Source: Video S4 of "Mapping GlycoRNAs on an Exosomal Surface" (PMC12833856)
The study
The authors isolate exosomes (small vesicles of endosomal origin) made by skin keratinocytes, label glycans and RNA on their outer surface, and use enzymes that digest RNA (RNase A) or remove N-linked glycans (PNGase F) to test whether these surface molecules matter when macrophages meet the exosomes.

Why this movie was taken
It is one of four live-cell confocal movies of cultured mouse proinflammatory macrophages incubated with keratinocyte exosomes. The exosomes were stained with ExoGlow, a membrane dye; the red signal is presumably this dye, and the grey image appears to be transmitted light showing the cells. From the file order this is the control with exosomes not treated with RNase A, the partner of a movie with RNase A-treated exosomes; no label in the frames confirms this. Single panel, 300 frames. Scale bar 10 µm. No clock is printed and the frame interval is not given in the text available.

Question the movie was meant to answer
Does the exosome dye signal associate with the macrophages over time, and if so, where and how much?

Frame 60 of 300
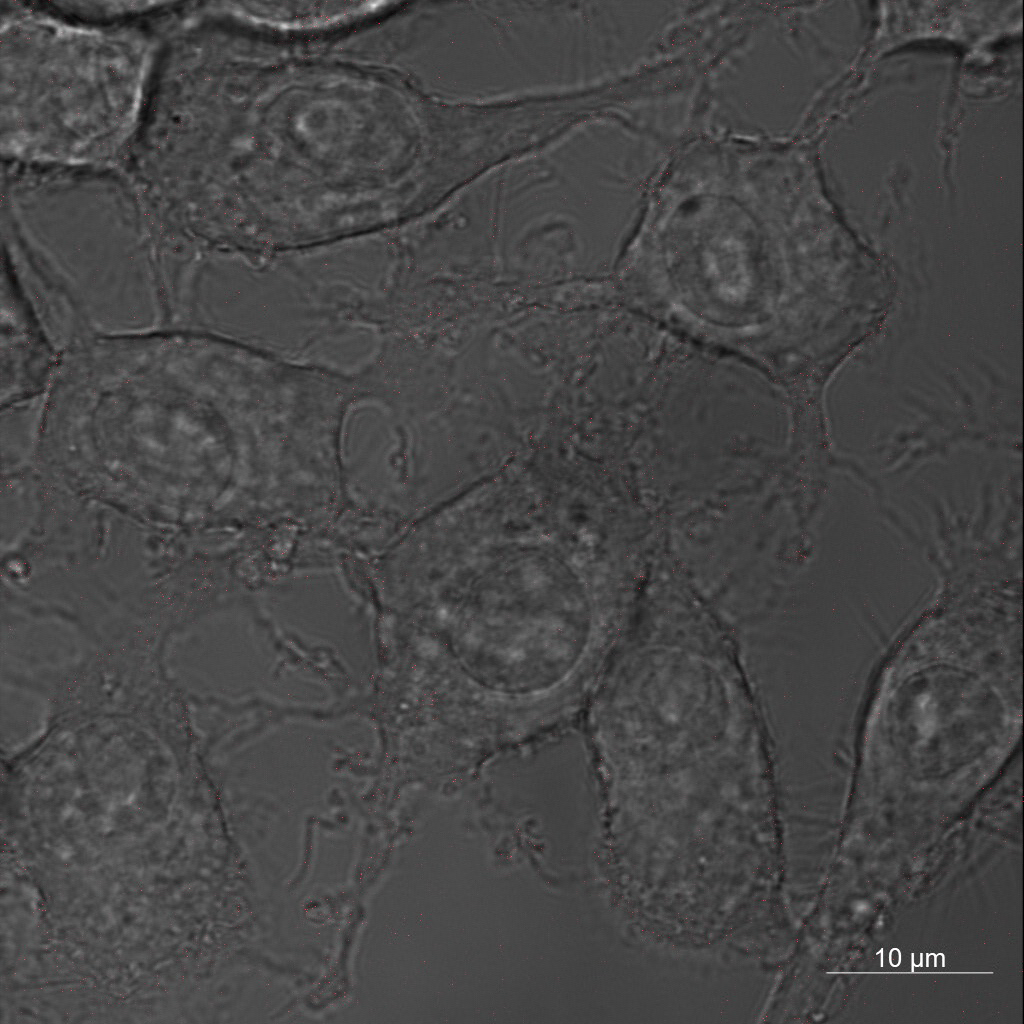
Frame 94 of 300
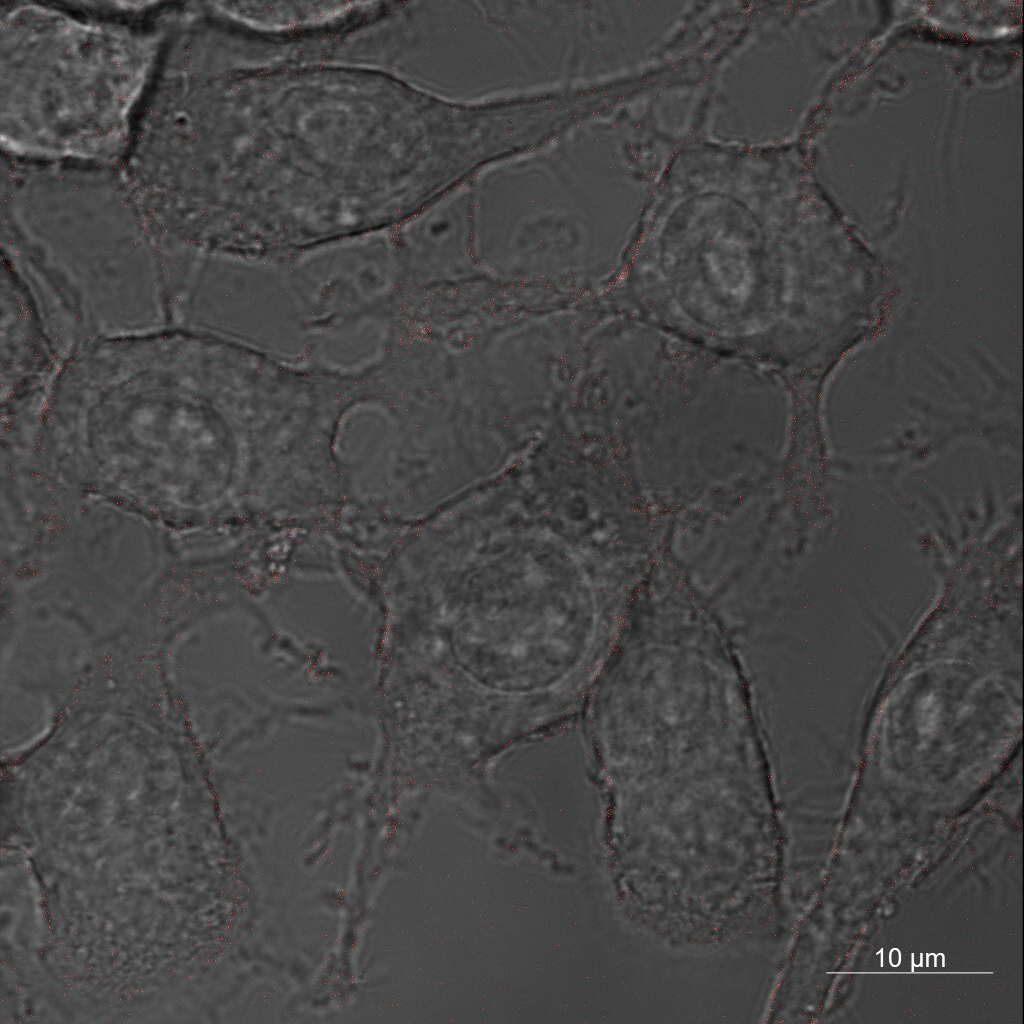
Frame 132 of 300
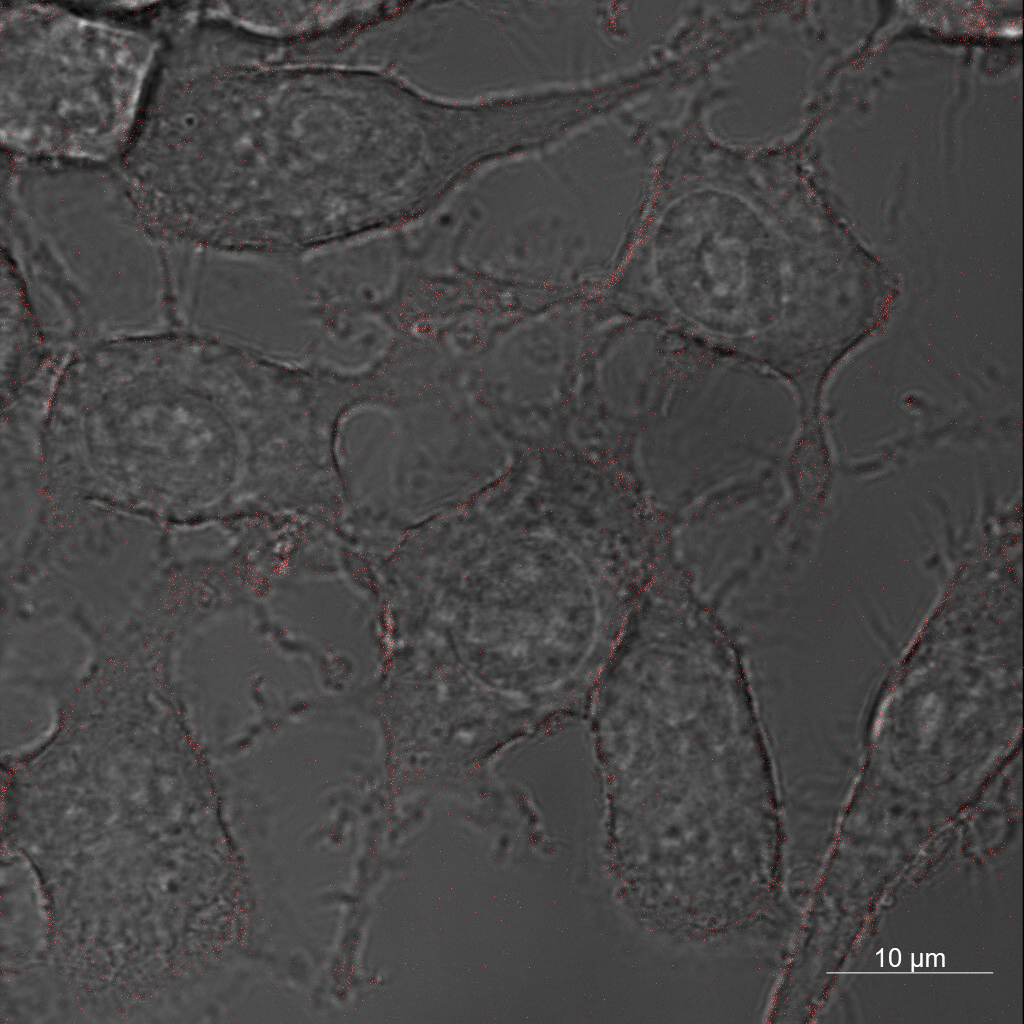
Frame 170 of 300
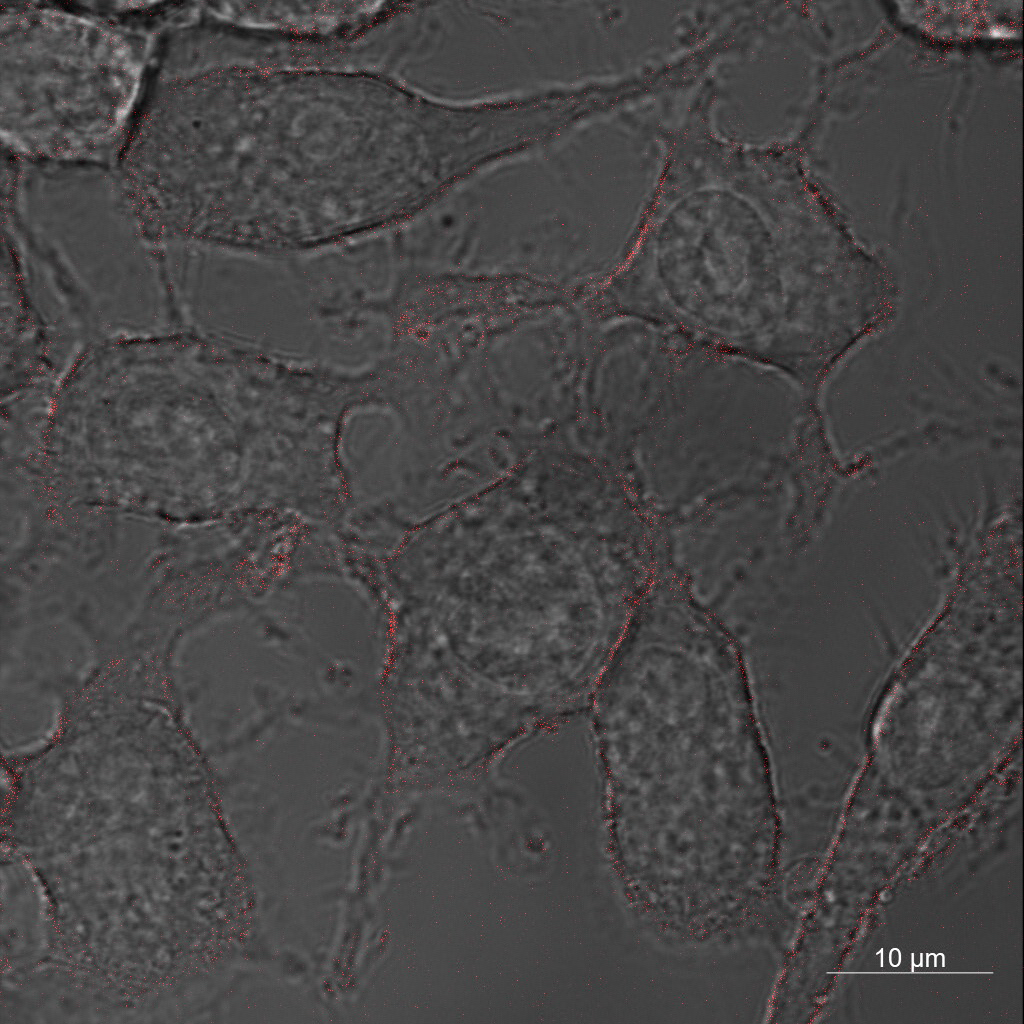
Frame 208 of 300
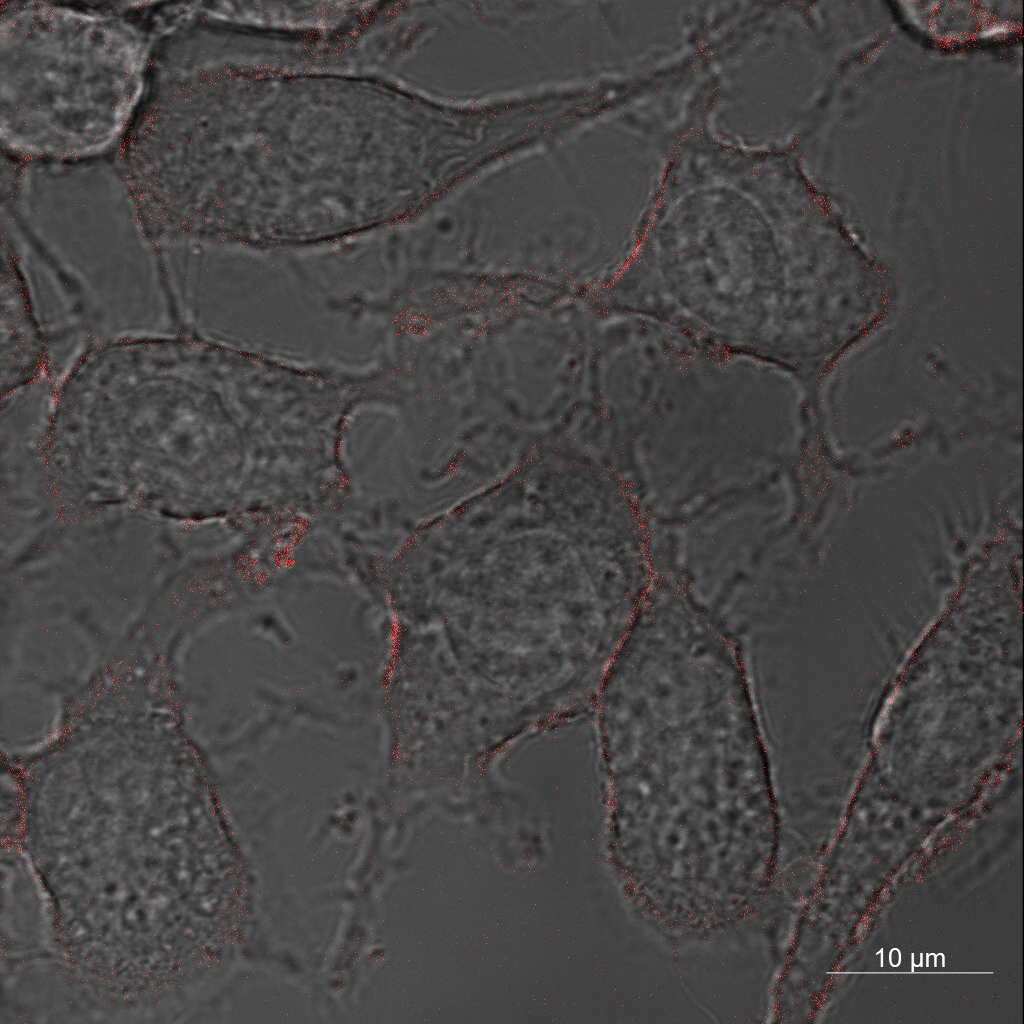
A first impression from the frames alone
ExoGlow fills in as a shared, gradual plasma-membrane outline instead of discrete arriving particles. Seen: after a lag of about 30-40 frames, margins of all cells gain dye together. The label becomes fuller lines, with no obvious bright particles landing and almost no deep puncta. Established: lipophilic dyes can leave vesicles or travel on non-vesicle carriers. Inference: the pattern fits dye transfer or fusion as well as many unresolved docked vesicles. If transfer dominates, a contrast with RNase A-treated exosomes could reflect a change in dye exchange, dye load or carrier content and not RNA-dependent uptake. This bears directly on how the movie is read.

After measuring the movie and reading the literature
Exosome dye paints macrophage membranes like a stain
Over about half an hour the red dye meant to mark exosomes gradually outlined the macrophages in view instead of arriving as separate spots, which looks more like dye in the cell membrane than swallowed vesicles, although how the dye got there was not tested.

Does the red signal report exosomes taken up, or dye in the macrophage membrane? No bleaching, second vesicle marker or dye-only control exists, so the movie cannot settle the cause. What is seen is clear. Red starts near background, lifts at about frames 22-30, climbs to a peak at frame 256 and falls slightly. Twelve of 12 regions rise, at half-maximum between frames 110 and 152, without steps above about 5% of peak. Averaged frames show thin lines along cell borders. Six of 7 interiors stay near dark; one box, in the top-left cell, reads higher.

Could the lines be docked vesicles? In 7 of 7 usable margins (2 others mistraced), fine variation was 0.09-0.35. Simulated immobile particles would need about 10 per micron or more to look so smooth. A new test for moving particles found none of the extra variation expected of sparse ones, but cannot see dense ones. The stated dose of 10^8 particles supplies at most about 0.1-3 per square micron for assumed vessel sizes. Micron-sized patches persist and speak for some clustering. I favour dye in the membrane at about 75%, route unknown.

The rising outline repeats in S2, the other untreated movie, and not in S1 or S3, which show only faint static rims in the cell measured. This enzyme dependence is the best evidence against simple free dye. It does not establish RNA-dependent uptake: the loading check is for PNGase F only, the RNase plot has one trace per condition, and no dye removal is described for the uptake assay.

The paper plots this curve and shows the outlined cells (Fig. S14) but reads uptake, citing a 9 um depth that is the gap between two dishes' peaks. In the enlarged z tiles red looks hazy over the field and cannot be placed inside cells. Dye transfer is not discussed in passages read.

The pitfall itself is known: lipophilic dye reaches cells without vesicles (PMC5699187), and dyes may diffuse to other membranes (PMC7768372). What remains is a practical caution about this assay. FRAP, a mock dye preparation, an RNase A loading control and tetraspanin-tagged exosomes would decide.

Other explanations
1. Many unresolved vesicles on the surface: about 17%. For: patches, resolution limit, dense mobile particles not excluded. Against: smoothness and dose.
2. Fusion or hemifusion delivering dye: a sub-route inside the 75%, about 15-20% as main route. For: outline, enzyme sensitivity. Against: no region-scale steps; not tested at single-vesicle level.
3. Endocytic uptake as the source of the outline: below 5%. Against: 6 of 7 interiors dark. For: top-left box 4.2. Later uptake is not excluded.
4. Imaging artefact: below 5%. Transmitted focus changes during the movie, but fluctuations are unshared and S3 is flat. Faint static rims in S1 and S3 may be autofluorescence or display bleed; they do not rise.
5. Treated/untreated contrast: RNA-dependent contact, dye load or loss, enzyme carry-over, batch. Not separable: the loading check is PNGase F only, RNase plot has one trace per condition, one movie per condition, and S3 contains rounded cells.

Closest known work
Nearest: PMC5699187 (Takov 2017), opened in passages. Same: lipophilic-dye signal in recipient cells does not follow vesicle content and occurs with commercial exosome-depleted FBS or pure protein. Differs: other dyes, endothelial cells and cardiomyocytes, 3 h endpoint, no enzyme arm, negative washed dye-only control. Left as new: only a live time course of ExoGlow on macrophages that looks like this known pitfall.
PMC7768372, opened in passages: dyes may diffuse to other membranes; protein-tagged vesicles lay perinuclear rather than at the plasma membrane. Hepatoma cells, hours.
PMC11544725, opened in passages: same lab, same ExoGlow assay and dose; no dye-only control in passages retrieved.
PMC12087298, PMC13055321, PMC13050282: seen in searches, not opened.

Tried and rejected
Repeated frames, saturation, gain step, shared focus fluctuation: not supported. The 15-frame puncta-density figures could be blurred by motion; replaced by adjacent-frame covariance. My first estimate of 15-30/um came from 3 smooth margins; with 7 it falls to about 10/um or more. Mobile-particle test: informative below about 3/um only. Mistraced margins (bottom-left, top-left) dropped. Late spot counts (hundreds in S4 and S2) are not vesicle counts. Cell-free boxes: one is crossed by processes, the other rises only to 0.71, too weak to call dye in solution.

